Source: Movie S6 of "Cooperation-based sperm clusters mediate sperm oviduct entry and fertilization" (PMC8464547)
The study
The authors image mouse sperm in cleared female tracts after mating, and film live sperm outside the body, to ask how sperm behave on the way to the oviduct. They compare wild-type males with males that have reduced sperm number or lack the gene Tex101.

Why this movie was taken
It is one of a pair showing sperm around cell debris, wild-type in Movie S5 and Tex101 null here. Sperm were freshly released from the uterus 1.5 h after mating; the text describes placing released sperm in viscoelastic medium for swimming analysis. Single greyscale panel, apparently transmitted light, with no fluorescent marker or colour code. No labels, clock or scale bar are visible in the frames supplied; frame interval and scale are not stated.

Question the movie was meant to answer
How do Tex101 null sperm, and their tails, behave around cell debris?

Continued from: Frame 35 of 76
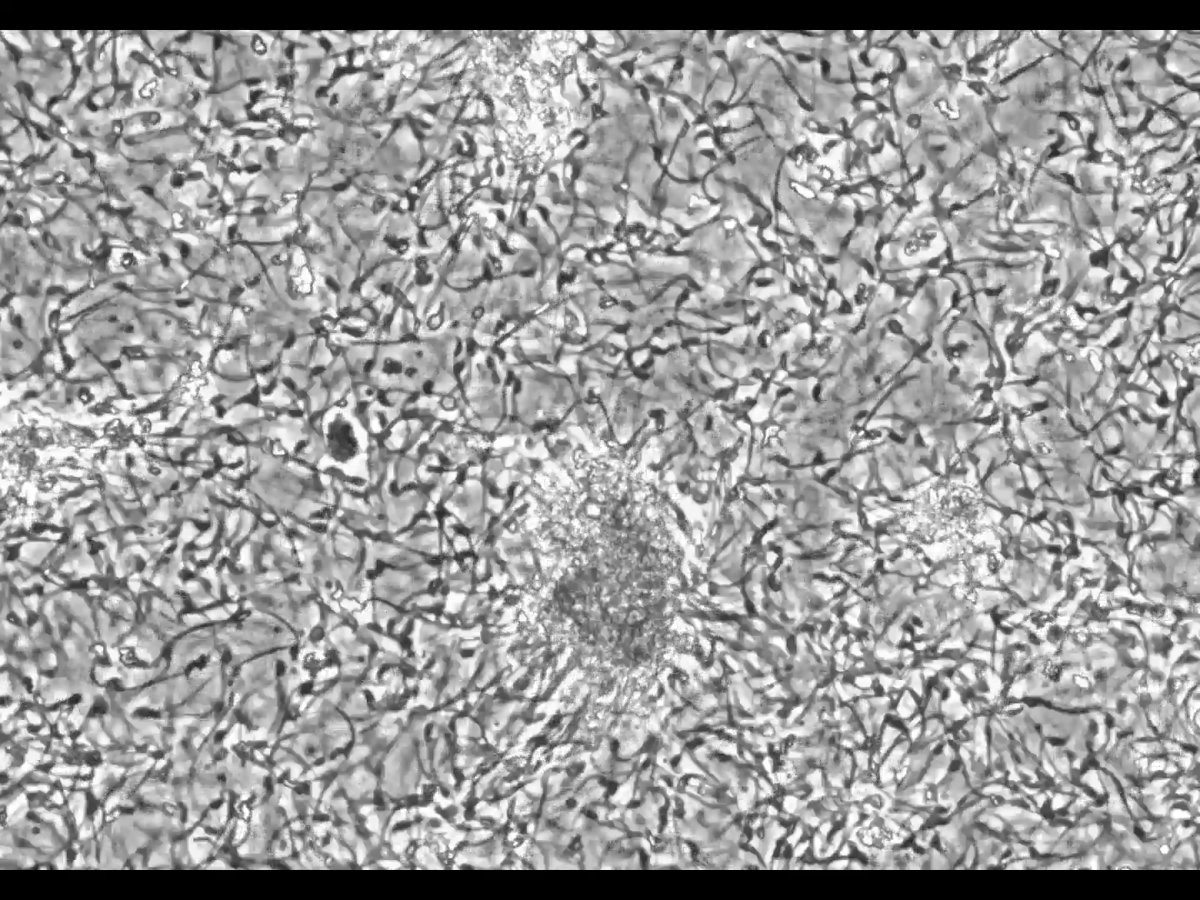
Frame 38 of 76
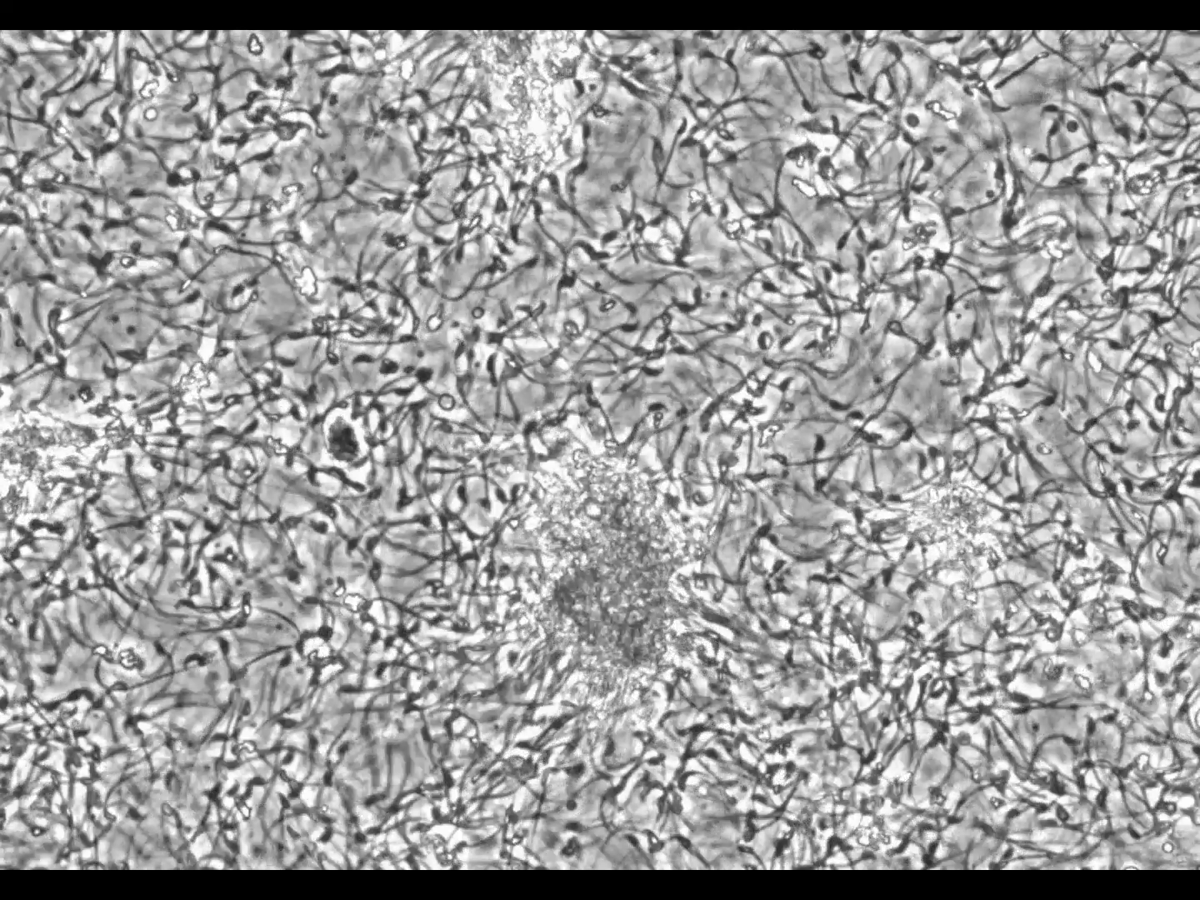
One sperm below the rounded body probably swings its tail about a held end, as expected if a bend reverses in a tethered cell. The tail that arced above the long, gently curved one is replaced by two nearly parallel tails sweeping in from the opposite side, while a dark spot where the arc ended stays almost in place. A newly arrived neighbour could look the same, so my earlier suggestion of contact guidance is weakened: the arc did not last. The long tail beneath keeps its shape and position, which supports its being stuck or weakly motile.

At the central clump, the lower-right streaks regain a denser, outward-curving bundle while the lower-left fan persists, again suggesting that retained sperm change their bends within a stable arrangement. Tails are redrawn in both distinct steps of this interval. The first looks larger because it spans a longer gap in the recording, so it is not a burst of synchronous beating.

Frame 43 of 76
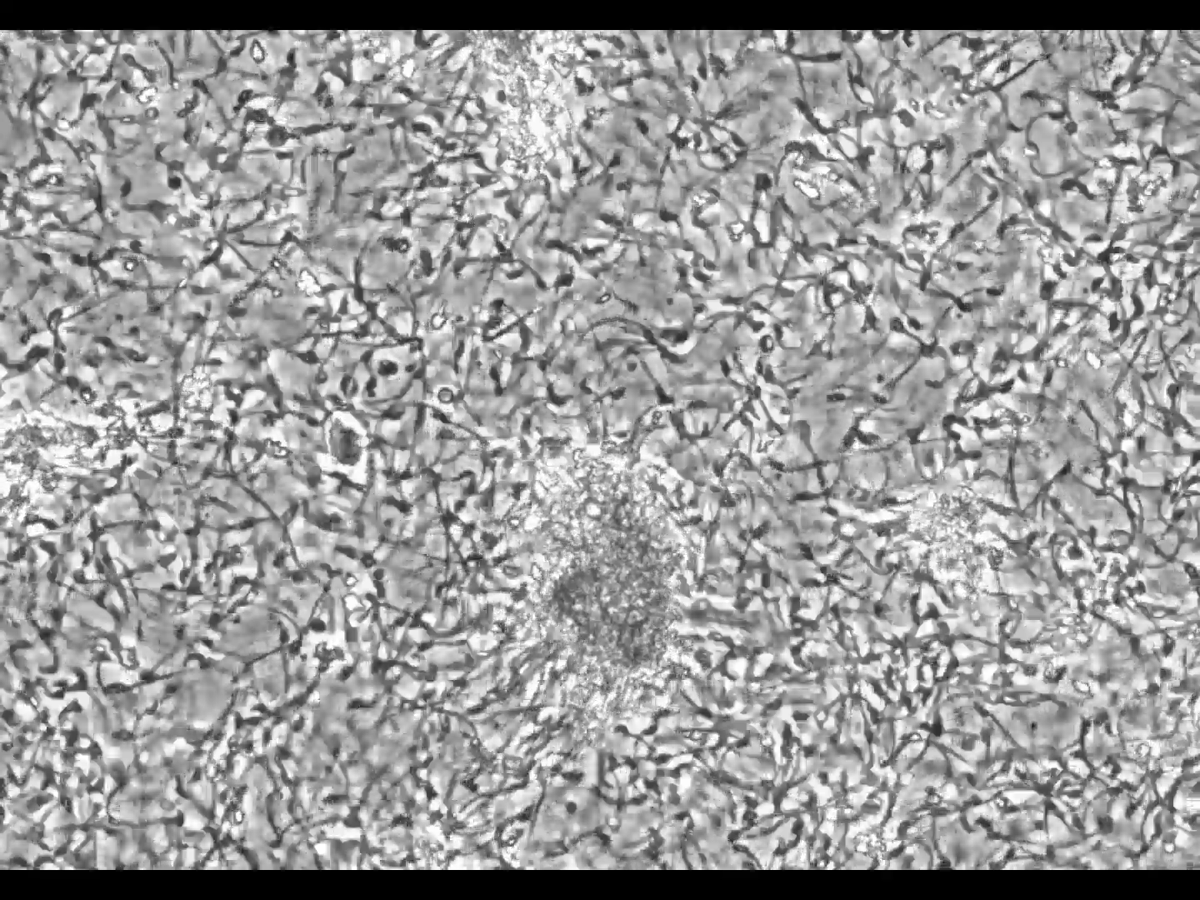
The sperm keep beating in place around the debris, and the contrast between active and inactive cells grows clearer. In the open mesh below the rounded body, the two tails that swept in together hold their shared course through the next distinct images and are lost only in the last one, along with the dark, head-like material where they ended. A held sperm changing its bend would explain this, but replacement by a neighbour is possible. The long, gently curved tail beneath still reaches the same small fragment, so that cell is most likely stuck or barely motile.

At the central clump, the lower-right bundle gives way to shorter streaks pointing more directly sideways, while the lower-left streaks still point outward. Retained sperm could produce this by bending differently, without any leaving.

The last distinct image follows a longer gap than the others, and tails there look broken into short pieces because compression blurs fine detail, so neither change is evidence of altered beating or dispersal. Synchrony remains unproven.

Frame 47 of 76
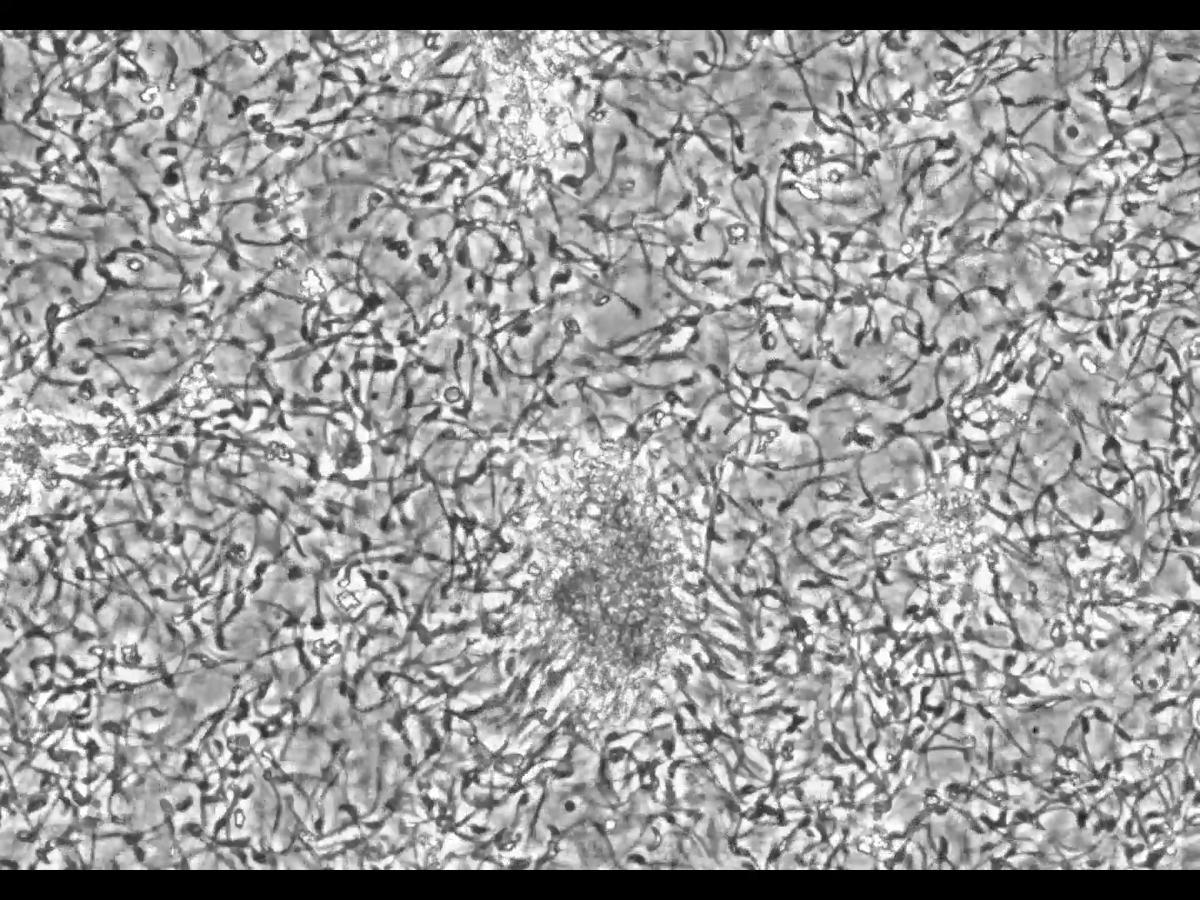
The sperm keep beating while the debris holds its place, and the central clump carries fans on both lower flanks. On the lower right, the short sideways streaks become a wider spray angled downward and outward, and the lower-left streaks sharpen. Retained sperm swinging their tails together through crowding would produce this, but exchange or differently phased beats remain possible. The largest change falls where the recording skips, so its apparent suddenness says nothing about the beat.

Around the rounded body, sperm tails and dark, head-like material now cover or press on one side, and its outline looks smaller. They probably overlap it, though its lower edge has also shifted slightly away from them, as pushing would do. Still no radial fan forms there.

In the mesh below, several tails run nearly parallel beside a small fragment, then cross more loosely, suggesting brief trapping or chance. The long, gently curved tail remains near its fragment. Tails look continuous again, confirming that their earlier fragmentation was compression.

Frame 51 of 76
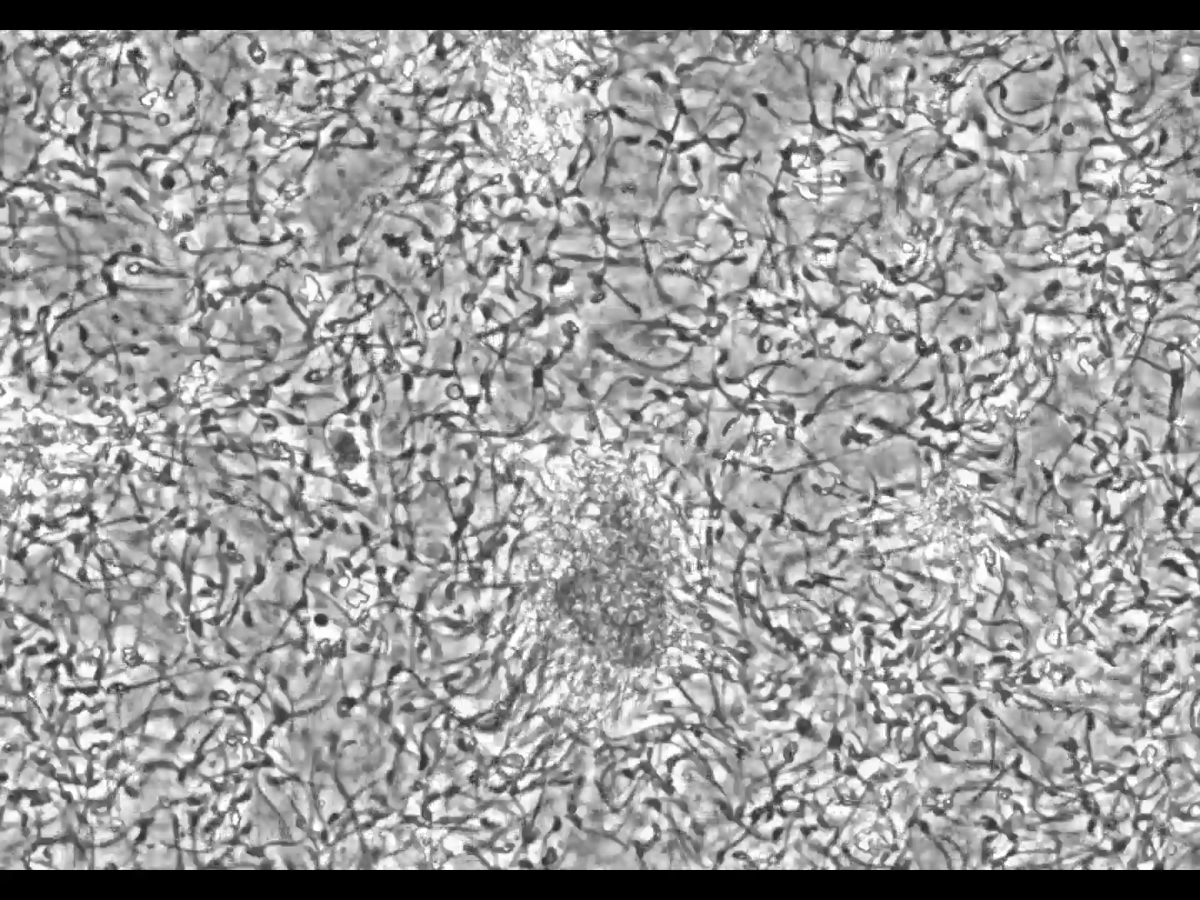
The sperm at the central clump stay ordered while the detail changes. The lower-right tails line up most strongly on the way through this interval and then loosen, and the bold lower-left streaks become finer and less distinct. Just beyond the lower-right flank, a long curved tail or narrow bundle appears, lying across the fan rather than along it, so it probably belongs to passing or crowded sperm rather than attached ones.

Around the smaller clump to the right, short streaks lie on the left side, and a tail looped above it fades from view. Its tails as a whole point outward no more than those in the open mesh, so this is at most a weak, local hold. Nearby, one dark head and a fine, nearly straight tail keep their places amid the redrawing, probably belonging to stuck or weakly motile cells.

The rounded body stands clearer again but does not return to its old place: it lies about a fifth of its own length farther from the crowded side and looks paler. Sperm pushing past it is a likely cause, with a change of focus as the alternative. Phase-locked beating still cannot be established.

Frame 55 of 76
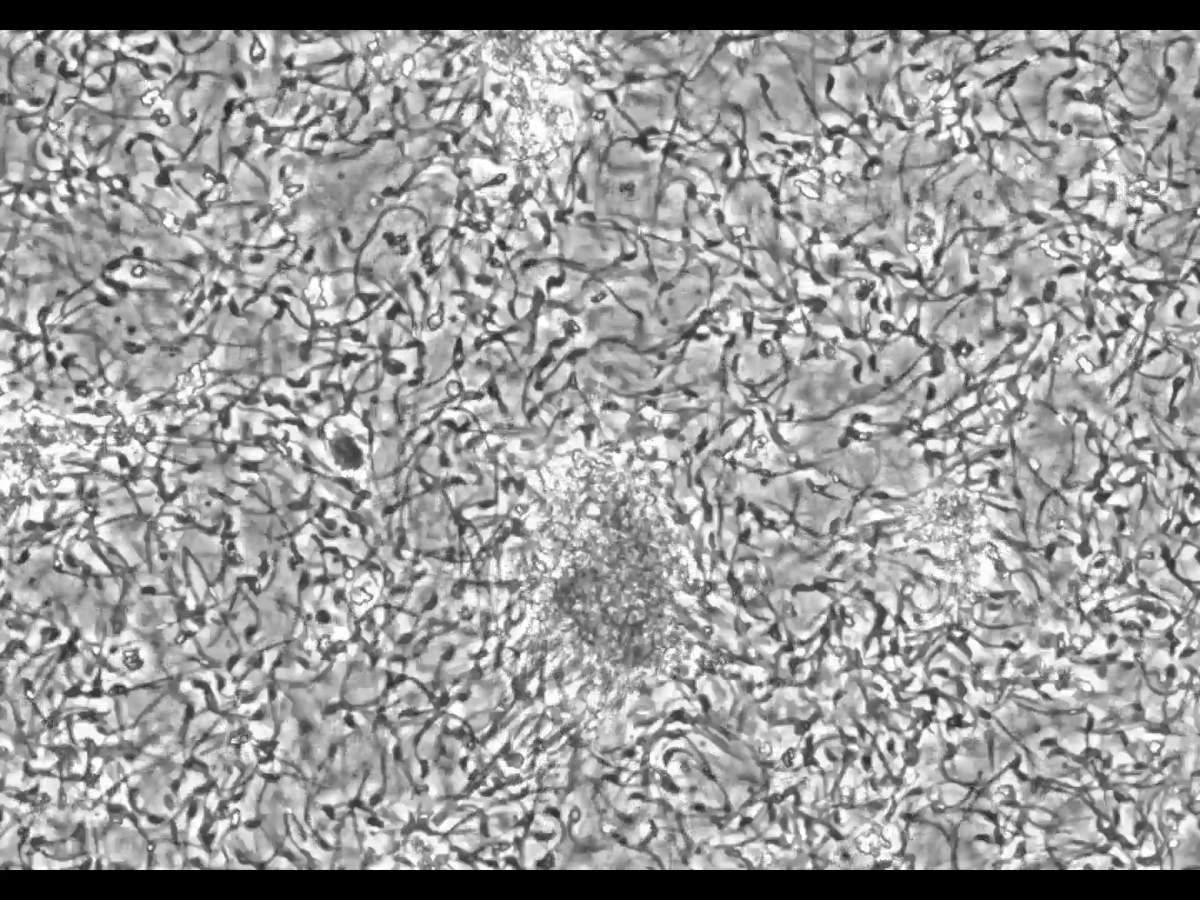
The sperm keep beating around fixed debris, and below the central clump several tails come to share one curve. They form nested arcs around a small stationary fragment in the last two distinct images, while short lower-left streaks still point outward. Close packing and fluid coupling probably make neighbours share a curve there, but this is alignment of shape, not proof of beating in phase. The long curved tail that lay across the lower-right fan is gone, which fits a passing or rebending sperm, and the fan itself loosens.

At the smaller clump to the right, the streaks on the left flank thin, while several tails below and to its right run outward and later give way to fewer, more curved ones. The direction keeps changing and is no more outward overall than in the open mesh, so these are probably passing neighbours as much as held cells. Nearby, a dark head and a fine, nearly straight tail barely change, strengthening the reading that those cells are stuck or weakly motile.

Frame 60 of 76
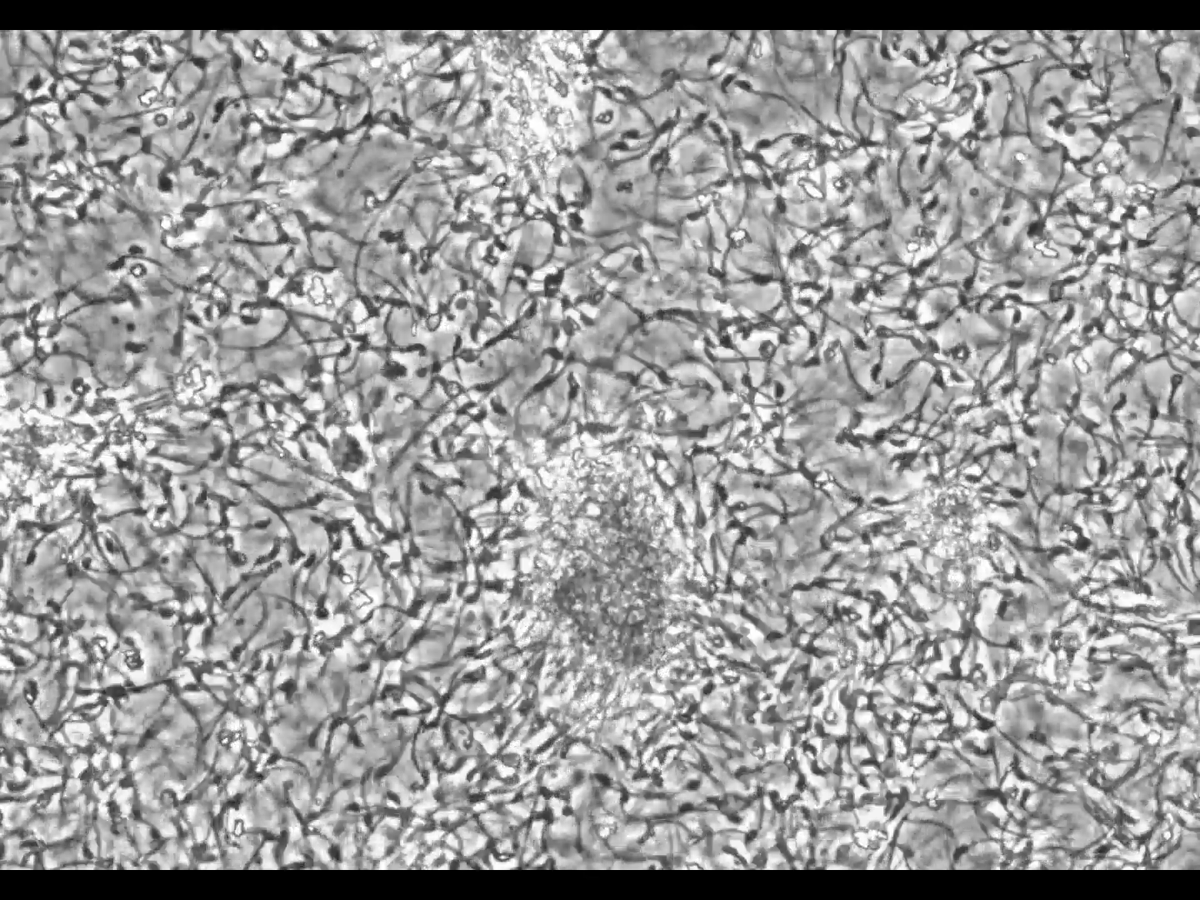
The sperm on the lower-right flank of the central clump bend together and then partly recover. Midway through, several long tails arch downward side by side until they run along the clump's edge instead of away from it, so that flank briefly has no outward fan. By the last image some point outward again. Retained, crowded sperm sharing a bend would do this, although exchange is possible. The lower-left fan persists throughout, and the nested arcs below the clump have broken into short streaks, so that shared curve was temporary.

A small tuft near the mass at the field's edge gives the clearest sign yet of several tails working from one shared point. A few tails converge on a dark spot that stays almost in place while their free lengths take new curves and finally splay downward. Heads held together or caught on unresolved debris would explain this better than a chance crossing, though attachment is not visible. Beside it, fine, straight tails again suggest stuck or weakly motile cells.

Tails also run diagonally across the edge of the rounded body without a radial fan, probably just passing over it. Phase-locked beating remains unproven.

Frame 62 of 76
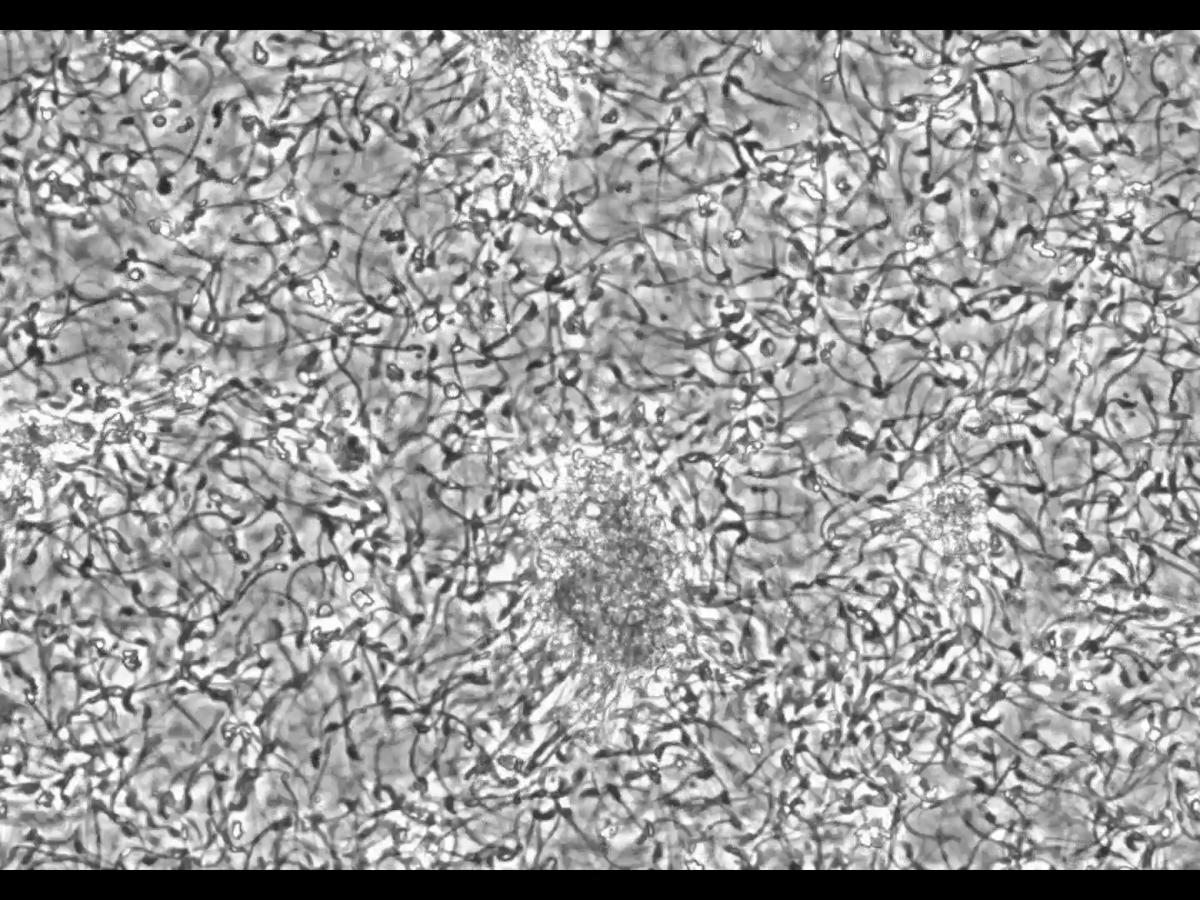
The sperm keep beating around fixed debris, and the tuft just below the mass at the field's edge persists while its shape changes. Its tails first splay downward from the dark spot. In the next distinct image they spread more widely and cross other tails, yet several still meet at the same point. A meeting point that outlasts the changing curves favours heads caught together, or on unresolved debris, over a chance crossing, though attachment itself is not visible.

In the open mesh below the rounded body, a short, nearly straight sperm keeps its place through this redrawing, so it is probably stuck or weakly motile, as are the fine, straight tails at the edge mass.

At the central clump, the lower-left streaks still point outward, supporting lasting retention there. Below and to the right of the smaller clump, the nearly parallel tails lose their shared course, as expected of temporary crowding. The last change looks large because the recording skips there, so it cannot show synchronous beating.

